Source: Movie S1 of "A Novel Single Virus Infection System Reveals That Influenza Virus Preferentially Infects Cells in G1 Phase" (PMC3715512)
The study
The authors use optical tweezers (1064 nm laser, 0.6 W) in a microchip to trap single influenza virus particles (A/PR/8/34, about 100 nm), carry them from a virus pool to a cell chamber and release them onto individual cultured H292 human lung epithelial cells. They test whether the cell cycle phase of the host cell affects virus attachment.

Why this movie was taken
It is the real-time record of one such manipulation. The virus envelope is labelled with the fluorescent lipid dye DiI, so the particle is the labelled object; the cells carry no marker named in the caption. Imaging is on an inverted microscope with a 100x oil objective. The file is a single greyscale panel with no printed clock, scale bar or labels; frame interval and scale are not given. The caption mentions one H292 cell; it does not say its cycle phase, or whether more than one cell is visited in the clip.

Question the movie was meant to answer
How does a single virus particle move after it is brought to a cell with the tweezers and released?

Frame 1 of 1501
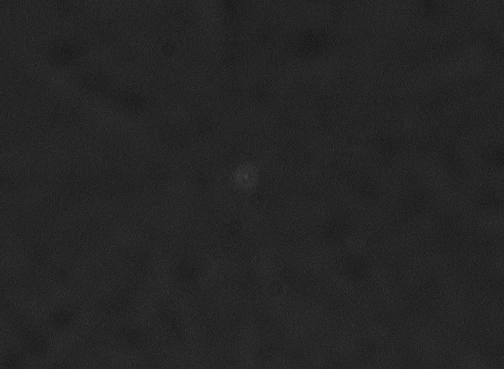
An influenza particle, a roughly 100 nm lipid envelope studded with haemagglutinin and neuraminidase, is about to be offered to an H292 lung epithelial cell. From other work, haemagglutinin binds sialic acid on surface glycoproteins and glycolipids. Each bond is weak, so a virus holds on only when many form together, while neuraminidase cuts sialic acids and lets the particle loosen or shift. A bound virus can then be taken up by endocytosis. In water, a free particle this small diffuses several micrometres within a second, so its motion after release is a readout of attachment: continued wandering means no capture, whereas persistent confinement near the cell suggests binding. The tweezers replace the chance encounter with a chosen one, but the cell surface must still make the bonds.

At the start, no contact with a cell can be seen. One faint point sits within a diffuse round glow, probably the DiI-labelled virus lying above or below the focal plane. A single frame cannot show whether it is free or already trapped. No H292 outline is recognisable around it; the vague dark patches are out of focus and cannot be assigned to cells. The virus is therefore probably still in medium, before delivery.

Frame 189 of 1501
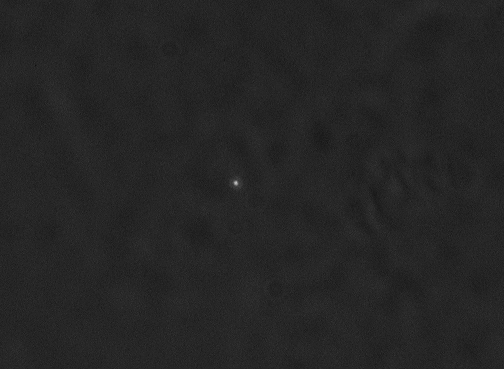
The virus has gone from free diffusion to being held by the tweezers, and it is now being carried through the medium above a layer of cells. Until about frame 97 the DiI-labelled particle wanders and drifts in and out of focus while the background stays put, as expected of a particle diffusing sideways and in depth. Within three frames it then snaps to one position and stays there, bright and crisp, with its step size cut about tenfold, while the scene behind it slides away and is replaced. A virus stuck to a surface would move with that surface, so the laser is holding it while the stage moves. The brightening fits a virus drawn into focus rather than one gaining dye.

The present stillness is optical confinement, so it says nothing about haemagglutinin binding. The scenery passing behind the virus includes oval outlines with dark central spots, probably nuclei with nucleoli, and pale borders between them. It is therefore probably a sheet of spread, adherent H292 cells rather than bare chip. The virus passes over them without being caught, but its height above them is unknown.

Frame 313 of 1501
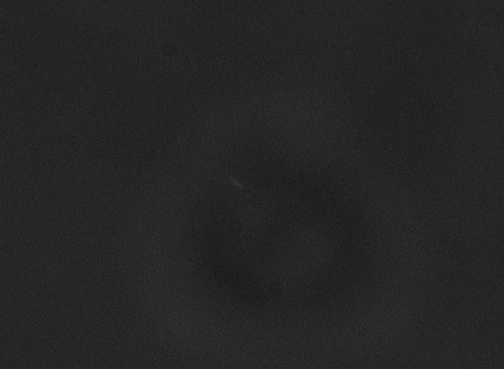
The tweezers are bringing the virus to a cell. The DiI-labelled particle stays at one point while a large, blurred, rounded body, probably the H292 cell, slides in until its margin reaches the virus, and it is still moving at the end. The textured layer of spread cells fades first, so the virus was probably lifted well clear of that layer before the rounded cell approached. A cell that shows up at this height is probably rounded up and taller than its flat neighbours.

The virus dims progressively, its spot first spreading into a faint ring, before any overlap with the cell. Displacement out of focus in the trap probably contributes, and DiI bleaching may too; uptake would not explain it. At the last moment the spot becomes a short streak, perhaps from rapid movement within the trap, drag or optical distortion, so it cannot be read as rolling on the membrane.

The cell is far out of focus, so membrane contact is unproven. The unchanged position still reflects the laser, and neither release nor haemagglutinin binding is evident.

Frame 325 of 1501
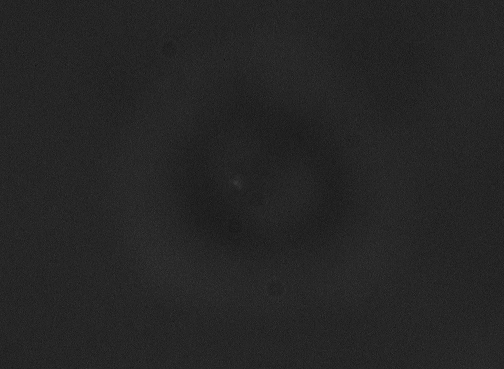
The tweezers still hold the virus while the H292 cell is brought further under it. The DiI-labelled particle keeps its position as the cell's blurred outline glides past, so the virus passes from beside the margin to well within the outline. This relative sliding argues against firm attachment: a virus anchored by many haemagglutinin–sialic acid bonds should travel with the membrane unless the trap tore it loose or dragged it along the surface. The virus is probably still in medium above the cell, though brief, weak contacts cannot be excluded.

The streak collapses into a compact spot that brightens, then blurs again slightly, without net travel. That reversal fits shifts in depth or wobble within the trap, and it weakens bleaching as the main cause of the earlier dimming. Overlap in this view is not contact in depth, and there is still no sign of release.

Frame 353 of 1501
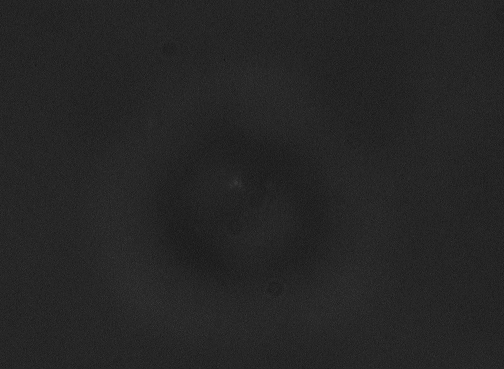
The tweezers still hold the virus while the H292 cell is repositioned beneath it, so the membrane has not yet captured the particle. The cell's blurred outline first drifts slightly sideways, then moves faster in a different direction at the end, taking the virus from one side of the outline to another part of its interior. The DiI-labelled particle stays put throughout. A virus firmly bound by many haemagglutinin–sialic acid bonds should have followed that last shift unless the trap overpowered them.

The spot sharpens and brightens while the cell is nearly still, then dims and breaks into a small cluster as the cell moves. Fluid drag may be displacing the virus in the trap. The cell could also be bending the laser or the emitted light, since an inverted objective would view a virus above the cell through it. The cluster therefore need not mean several particles or a disrupted envelope. Neither release nor uptake is evident, and the gap in depth remains unknown.

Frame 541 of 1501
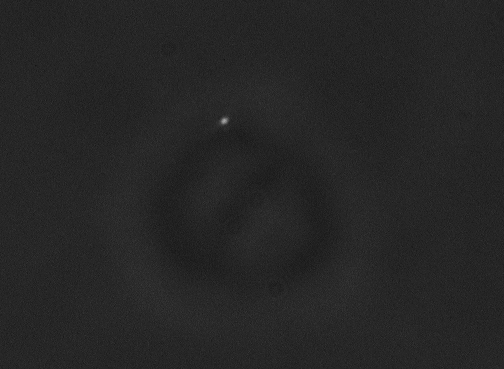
The tweezers have released the virus while it overlaps the H292 cell, and the cell has not caught it. The DiI-labelled particle first stays at the trapping point. From about frame 373 it steps away while the cell stays almost still, fades to a faint blur as it heads toward the margin, and is nearly lost until about frame 415. It then sharpens near the margin and wanders outward to just beyond the blurred outline. The faint trail makes it likely that this is the same particle, although a gap remains. A sudden brightening at frame 430 comes with a step in light across the whole field, so the excitation was probably raised; the virus did not gain dye.

The virus does not stay with one patch of the outline. Its steps, about 3 per cent of the cell's width per three frames, match those of the free virus before trapping, and its spread keeps growing with time. There is therefore no sign of anchoring by many haemagglutinin–sialic acid bonds or of slowed diffusion, though brief contacts could be missed and depth is unresolved. A steered laser could trace such a path, but not easily with steps this free.

The cluster reappears while the cell is still, then becomes one compact spot beyond the margin. That weakens drag as its cause, favouring defocus or light distortion by the cell over a disrupted envelope.

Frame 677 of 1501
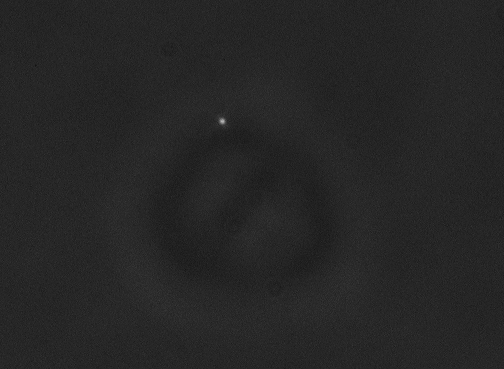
The virus keeps diffusing beside the H292 cell without settling on any visible point, so the cell has still not captured it. The DiI-labelled particle steps away from the margin, lingers, then drifts back along a slightly different path almost to where it began, while the cell stays still. Its whole excursion spans about a sixth of the cell's width. Its steps are as large as before trapping, and their size alone predicts a wander of about this extent over the interval, so the return needs no restraint. Repeated weak haemagglutinin–sialic acid contacts that break and re-form, with help from neuraminidase, remain possible but are not needed to explain the path. A trap still steering the particle would be an awkward way to produce it.

The spot blurs and resharpens while the cell's appearance barely changes, so the virus is probably moving in depth. Its cluster form recurs outside the outline, which weakens light distortion by the cell as the cause, and its return to a compact spot again argues against a broken envelope. Uptake is not evident.

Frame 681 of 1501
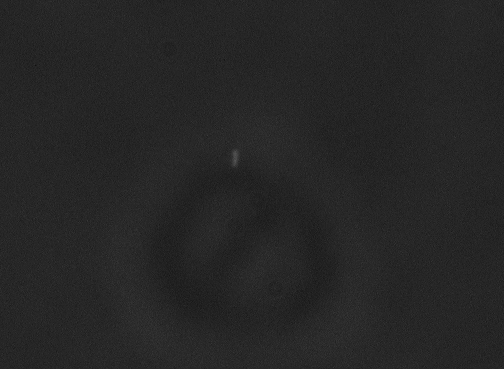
The virus now travels with the H292 cell instead of staying put, so a fixed trap is no longer holding it. The DiI-labelled particle first makes a small sideways step along the margin. The whole cell then shifts without changing shape, far too abruptly for crawling and probably because the stage moved, and the virus goes with it by nearly the same distance, keeping its place just outside the outline. Earlier, the cell slid past a stationary virus. The contrast makes release much more likely and weakens the steered-trap explanation for the previous wandering.

The virus becomes a dim streak along the direction of travel, as expected when its light is smeared during exposure; the envelope need not have elongated.

Travelling together fits attachment through haemagglutinin–sialic acid bonds, but does not prove it, because medium in a closed chamber would carry an unbound virus too. The sideways step suggests the virus is still mobile relative to the membrane, by loose contacts or by diffusion close to it.

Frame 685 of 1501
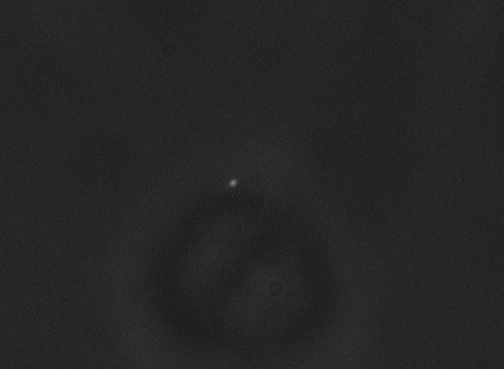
The virus is carried further with the H292 cell and keeps its place just outside the margin, which strengthens the case for release. Cell and DiI-labelled particle move in the same direction by nearly equal distances, then stop together, while specks in the optics stay still, so the stage probably moved. A fixed trap would have held the virus back, and a steered one would have had to copy the cell's path closely.

As motion stops, the streak becomes a compact, brighter spot. This supports smear during exposure as the cause of the streak and argues against a stretched envelope or lost dye.

The virus shows no clear lag behind the cell, as expected if several haemagglutinin–sialic acid bonds link it to the membrane. Medium moving with the chamber could carry an unbound virus equally well over so few frames, however, so attachment is still only probable. The spot remains outside the defocused outline, with no sign of uptake.

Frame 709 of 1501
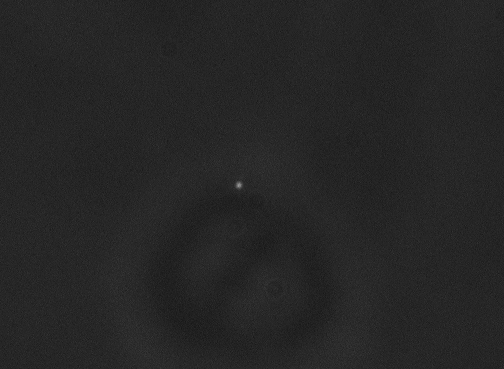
The virus is still jittering beside the H292 cell, so it is neither trapped nor rigidly fixed to the membrane. The stage has brought it back to within a few per cent of the cell's width of the place where the laser first held it, yet its steps remain far larger than in the trap, so the laser is probably off. With the cell now almost still, the DiI-labelled particle edges toward the margin, backs off slightly, edges in again, then makes its largest step outward and sideways along the margin. The whole excursion spans only a few per cent of the cell's width and has no steady direction, which argues against flow or active transport.

This mobility weakens the firm, many-bond attachment that the shared movement had allowed. The steps are like those of the free virus, and the interval is too short for their limited spread to show a restraint. A few short-lived haemagglutinin–sialic acid bonds, or a membrane projection too thin to see, cannot be excluded.

The spot is briefly two-lobed, then compact again, which fits movement or a shift in depth rather than a splitting envelope. Uptake is not evident.

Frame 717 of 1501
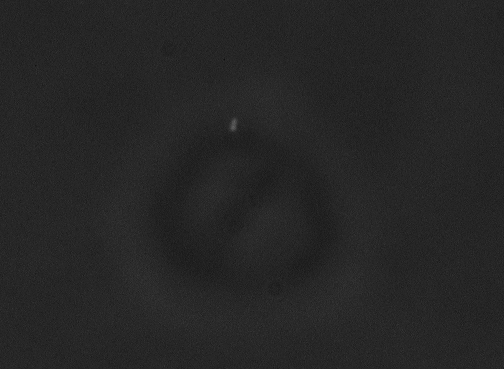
The virus is carried along with the H292 cell again, still close to the same side of the margin. The cell moves by roughly a quarter of its own width without changing shape, while specks in the optics stay put. This again points to stage motion rather than crawling. The DiI-labelled particle covers almost the same distance, with no clear lag, so a fixed trap is not holding it.

The match is not rigid. The virus slips a little sideways along the margin, then partly returns, while its distance from the outline hardly changes. These slips are about the size of its usual diffusive steps, so diffusion in medium carried with the chamber explains them as well as short-lived haemagglutinin–sialic acid bonds or a flexible tether would. Staying beside the cell through two moves therefore does not establish binding or even restraint.

The spot dims and lengthens roughly along the travel direction, most strongly at the end, so smear during exposure is likelier than a stretched envelope. Uptake is not evident.

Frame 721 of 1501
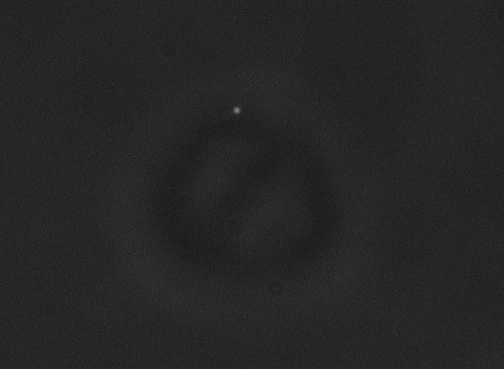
The virus has nearly completed the second shift with the H292 cell and remains just outside the same part of the margin. The blurred outline and its internal bands advance by about a tenth of the cell's width, and the DiI-labelled particle advances by about the same amount, while optical specks stay fixed. This is probably the tail of the stage movement, with the virus still free of a fixed trap.

The virus also ends slightly to one side, but the cell's edge is too blurred to tell slip along the membrane from measurement uncertainty. The interval therefore adds little to the case for loose haemagglutinin–sialic acid contacts over diffusion in medium carried with the chamber. What the virus does once the cell is still will be more informative.

The streak has become a compact, brighter spot, as it did after the first shift, supporting smear during exposure over a change in the envelope. Uptake is not evident.

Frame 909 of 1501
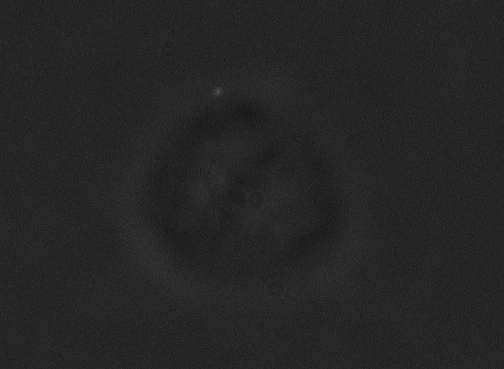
The virus keeps wandering beside the H292 cell long after the stage has stopped, with no sign that the membrane has slowed or captured it. Against a nearly still cell, the DiI-labelled particle jogs outward and back, then drifts along the margin, and finally steps outward with a partial sideways reversal. It roams over almost a quarter of the cell's width for a net shift of a little over a tenth. Its step size is the same as before trapping and would by itself carry a free particle about this far, so diffusion in the medium suffices. In other work, haemagglutinin bonds exchanging with the help of neuraminidase let influenza particles, including the strain used here, creep over receptor-coated glass (PMC5366856). That motion is mostly gradual, and nothing here requires it.

The spot spreads while the cell looks the same, so the virus probably moved in depth. It then vanishes as the cell blurs too, and both return clearer, which suggests the operator searching through focus. The total DiI signal falls to roughly half of what it was before the stage shifts, more than defocus explains, so bleaching is probably under way. The particle ends outside the outline, with no sign of uptake, and contact remains unproven.

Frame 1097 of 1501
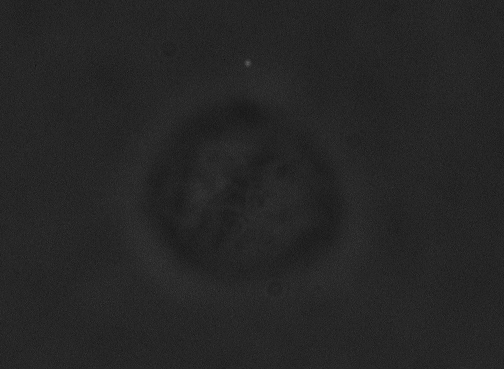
The virus has moved away from the H292 cell's visible margin, as a free particle can. The DiI-labelled particle heads outward and along the margin until the gap is roughly a quarter of the cell's width, while the cell stays put. Haemagglutinin–sialic acid bonds reach only nanometres, so they could not span this gap. Diffusion through medium is the simpler reading, although a thin membrane sheet or projection beyond the blurred outline could still carry the virus.

The spot dims, spreads and is lost, then the cell itself blurs and clears, probably as the operator searches through focus. A compact spot reappears somewhat nearer the cell. That recovery argues for movement in depth rather than bleaching or uptake as the cause of the loss. The reappearing spot is probably the same virus, but the gap in tracking leaves this unproven. Its remaining within the cell's vicinity fits diffusion and does not require a tether; stable attachment is not supported.

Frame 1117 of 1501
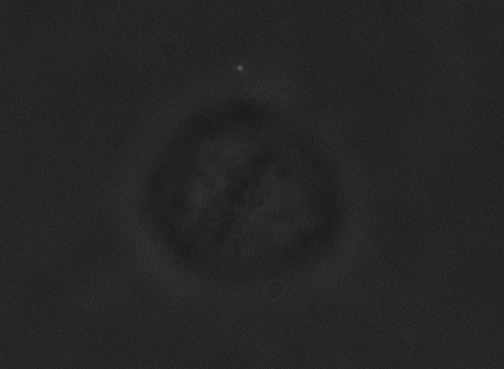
The virus keeps wandering in the medium beside the H292 cell, reversing direction within a short run of frames, as expected of free diffusion. The DiI-labelled particle moves along the margin and slightly toward the cell by about a tenth of the cell's width, then retraces roughly half of that path, while the cell stays still. The reversal argues against steady flow or directed transport.

The spot dims and blurs at the far end of the excursion, then returns compact and bright. The cell's appearance changes little, so the virus probably moved through depth as well. The recovery argues against bleaching or uptake as the cause of this dimming.

If the cell is 10–20 µm wide, typical of such cells, the excursion is one or two micrometres, far beyond the nanometre reach of haemagglutinin–sialic acid bonds. A fixed attachment is therefore unlikely, but a long membrane tether remains possible. A clear gap to the visible margin persists. The unknown frame interval prevents an absolute diffusion speed, but the steps are about as large as before the virus was ever trapped, so no slowing is detected.

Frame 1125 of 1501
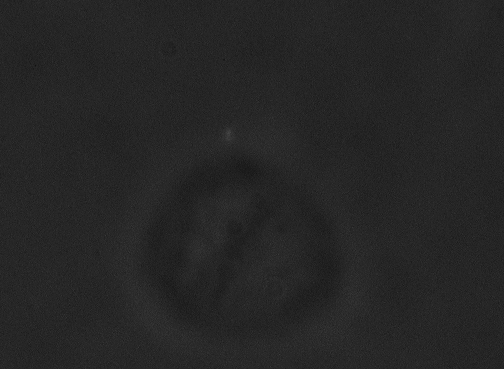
The virus is carried along with the H292 cell for a third time, now with a clear gap between them, so travelling together is weak evidence of attachment. The cell barely moves at first, then shifts quickly by about a quarter of its width without changing shape, while specks in the optics stay fixed, as in the earlier stage movements. The DiI-labelled particle covers a similar distance, so no fixed trap holds it. Since haemagglutinin–sialic acid bonds cannot bridge the gap, medium carried with the closed chamber is the simplest explanation, and it serves equally well for the two earlier shifts. An unseen membrane projection remains possible.

The virus also slips sideways and slightly toward the cell, by a few per cent of its width, mostly before and early in the fast shift, which suits continued diffusion. Its spot becomes a dim streak along the travel direction and is still streaked at the end, probably because the stage is still moving. Neither contact nor uptake is evident.

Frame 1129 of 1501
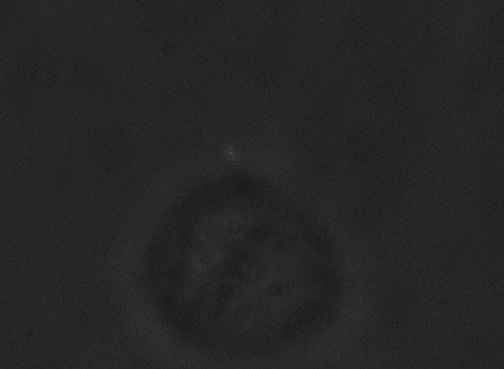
The virus finishes the third shift with the H292 cell and still has a visible gap to the margin, so this interval completes the carry without showing capture. Cell and DiI-labelled particle both advance by about a tenth of the cell's width in the same direction, while an optical speck stays fixed, as expected if the stage is moving both. The virus slips sideways by only about one per cent of that width, too little to separate diffusion from measurement error.

The virus streak shortens into a dim, slightly spread spot just as fine detail inside the cell becomes clearer. Both probably reflect the stage slowing, so the envelope need not have changed.

The gap, about a tenth of the cell's width, is probably still too wide for direct haemagglutinin–sialic acid bonds. The cell's edge is defocused, however, so thin membrane nearer the virus could be missed. Medium carried with the chamber remains the simplest explanation for their shared movement, and uptake is not evident.

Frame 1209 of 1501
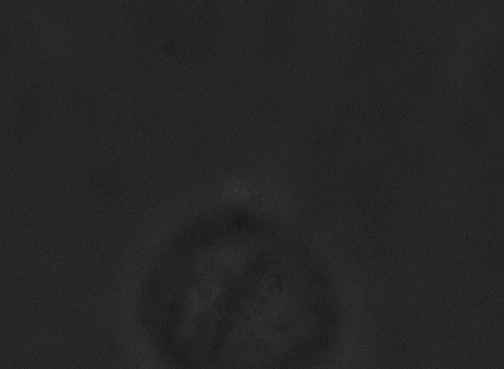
The virus wanders near the same part of the H292 margin, then is carried with the cell in a fourth, probably stage-driven shift. While the cell is almost still, the DiI-labelled particle first nears the cell, then drifts outward and along the margin and comes back, spanning about a tenth of the cell's width. That is similar to its earlier excursion, so nothing here revives the idea of a restraint. It is out of focus for much of the time, which leaves fine motion unresolved, and a thin membrane projection or brief contacts could be missed.

Late in the interval, the cell shifts by about a sixth of its width while an optical speck stays fixed. The virus moves about as far, with a small sideways offset, and a narrow gap remains. Chamber medium could carry it, so this does not show haemagglutinin–sialic acid binding.

The spot fades and resharpens, then ends dim and broad as the cell's interior also changes, so defocus or motion smear is likelier than uptake.

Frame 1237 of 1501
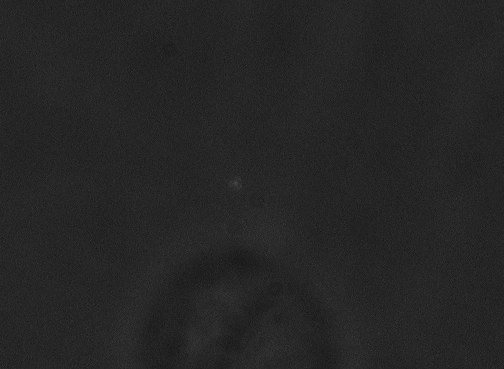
The tweezers have recaptured the virus, which is now being separated from the H292 cell. As the cell finishes its fourth shift, the blurred DiI-labelled particle stops following it, moves slightly outward and snaps into a compact, brighter spot. It lands on the same place in the field where the laser held it before release, and its wandering drops to almost nothing. When the cell later moves off by a little over a tenth of its width, the virus stays behind and the gap nearly doubles. Diffusion would not hold a particle this steadily, and medium carried with the chamber should have taken it along, as in the earlier shifts. Sharpening also fits a trap drawing the virus into focus.

The smooth separation argues against firm haemagglutinin–sialic acid attachment at this time and against a tight restraint. A weak bond broken by the trap, or a slack membrane tether, remains possible. The virus is visibly outside the cell, so uptake has not occurred.

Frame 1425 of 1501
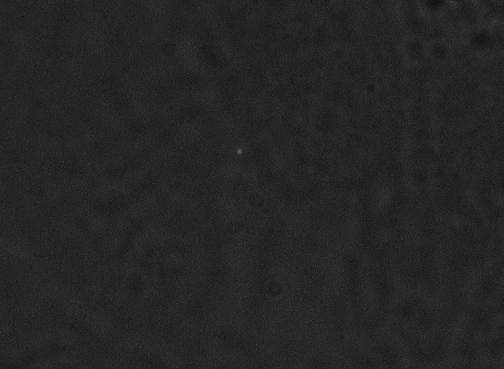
The tweezers have carried the virus away from the rounded H292 cell, brought it toward a layer of spread cells and released it again. The rounded cell leaves the field and the stage comes to rest while the DiI-labelled particle stays at the trapping point. The granular, lined texture then sharpens, so the focus, and probably the trap with it, is being lowered onto the layer. That texture resembles the nucleated sheet the virus crossed at the start, so it is probably flat, adherent H292 cells. Just after frame 312 the virus leaves the trapping point, blurs and begins to wander, first by about a tenth of the rounded cell's width, then in smaller steps with reversals, blurring and resharpening as it probably moves in depth.

The virus therefore escapes capture at first here too. Its steps are perhaps a fifth shorter than beside the rounded cell, as drag near a surface could produce, but the difference is small and uncertain. Diffusion in medium with brief contacts remains the simplest reading. The total DiI signal is now only about a quarter to a third of its level just after the excitation was raised, so bleaching is substantial, with no sign that the envelope has broken.

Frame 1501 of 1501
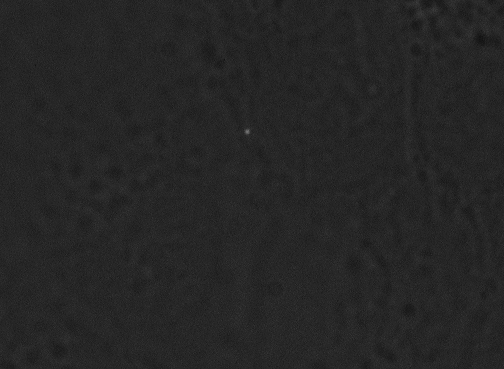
The virus passes from wandering to near-stillness, so something now restrains it, most likely the surface of a spread cell. The DiI-labelled particle takes a few more steps, then fades to a faint ring that stays near one place. The focus moves next: granules, lines and borders sharpen just as the virus returns compact and brighter where it vanished. It had therefore probably already settled onto the layer below the focal plane.

From then on its mean squared step is about fifty times smaller than during the wandering, and it stays sharp. The tweezers do not explain this, because the virus rests about a quarter of the rounded cell's width from the place where the laser held it both times, unless the beam was steered. Nor is it rigidly stuck: it creeps by about 2 per cent of that cell's width relative to the texture, then stops. If the rounded cell is 10–20 µm wide, that is a few virus diameters.

Several haemagglutinin–sialic acid bonds on a spread H292 cell would fit. In other work, wild-type virus of this strain crawls on receptor-coated glass through bond exchange that needs neuraminidase (PMC5366856); drift of the membrane beneath the virus, or loose nonspecific sticking, would look the same. The final spot is sharp, but its total DiI signal remains far below the earlier maximum, as expected from bleaching. Uptake is not shown.

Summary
An influenza particle infects only after several weak haemagglutinin–sialic acid bonds hold it to a cell. The tweezers choose the meeting, but the bonds must form unaided. Times are frame numbers, since no interval is given. The DiI-labelled virus diffuses at first, is trapped at about 100, and is carried over what is probably a sheet of spread H292 cells to a rounded one (by 325). It is released over that cell at about 373 and wanders out past the margin. It then jitters, reverses and changes depth with the same step size as before trapping. It travels with the cell through stage shifts (681–685, 717–721, 1125–1129, late by 1209), probably carried by the medium because a clear gap opens by 1097. It is recaptured at the original trapping point at about 1216 and parts smoothly from the cell. Lowered toward spread cells and released just after 312 frames into the next thousand (about 1313), it wanders again, then becomes almost still by 1462, away from the trapping point. Tracking gaps leave its identity likely rather than proven. The dye fades to roughly a quarter of its signal at 430, and uptake is never seen.

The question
Largely answered for this clip. After release at the rounded cell, the virus does not lock on. It diffuses in irregular, reversing steps, sideways and in depth (373–1209), without detectable slowing, and the tweezers then pull it away smoothly. After the second release, near spread cells, it first wanders (1315–1444) and then stops: its mean squared step falls about fiftyfold, apart from a slow creep of about 2 per cent of the rounded cell's width (1462–1501). A fixed trap cannot explain this, because the virus rests well away from the trapping point. Capture by a spread cell is the likeliest reading; loose nonspecific sticking is not excluded. Without a frame interval or scale, absolute diffusion speed cannot be measured, and contact in depth is not directly resolved.

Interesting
1. The first cell is rounded, with a dark band across its middle (541, 717, 1209), and probably stands above flat neighbours. It could be in mitosis, the band being aligned chromosomes. A related H292 chip study cites preferential binding to G1-phase cells, which carry more sialic acid (PMC4053322), so poor capture by a mitotic cell would make sense. Low to moderate confidence, because the cell is defocused and could be loosely attached or dying. A live DNA dye or a cell cycle reporter would test this.

2. The virus settles on the spread-cell layer and then creeps slightly (1462–1501). Influenza particles, including this strain, crawl on receptor-coated glass by haemagglutinin bond exchange that needs neuraminidase (PMC5366856). Moderate confidence in settling, low in crawling, since membrane drift could do the same. Test with a neuraminidase inhibitor, sialidase-treated cells and bare glass.

3. The virus remains near the rounded cell for hundreds of frames, even across a visible gap (541–1209). Its unchanged step size means this needs no tether; chance and repeated refinding by the operator suffice. Moderate confidence. Test with a membrane dye, timed three-dimensional tracking and inert beads of similar size.

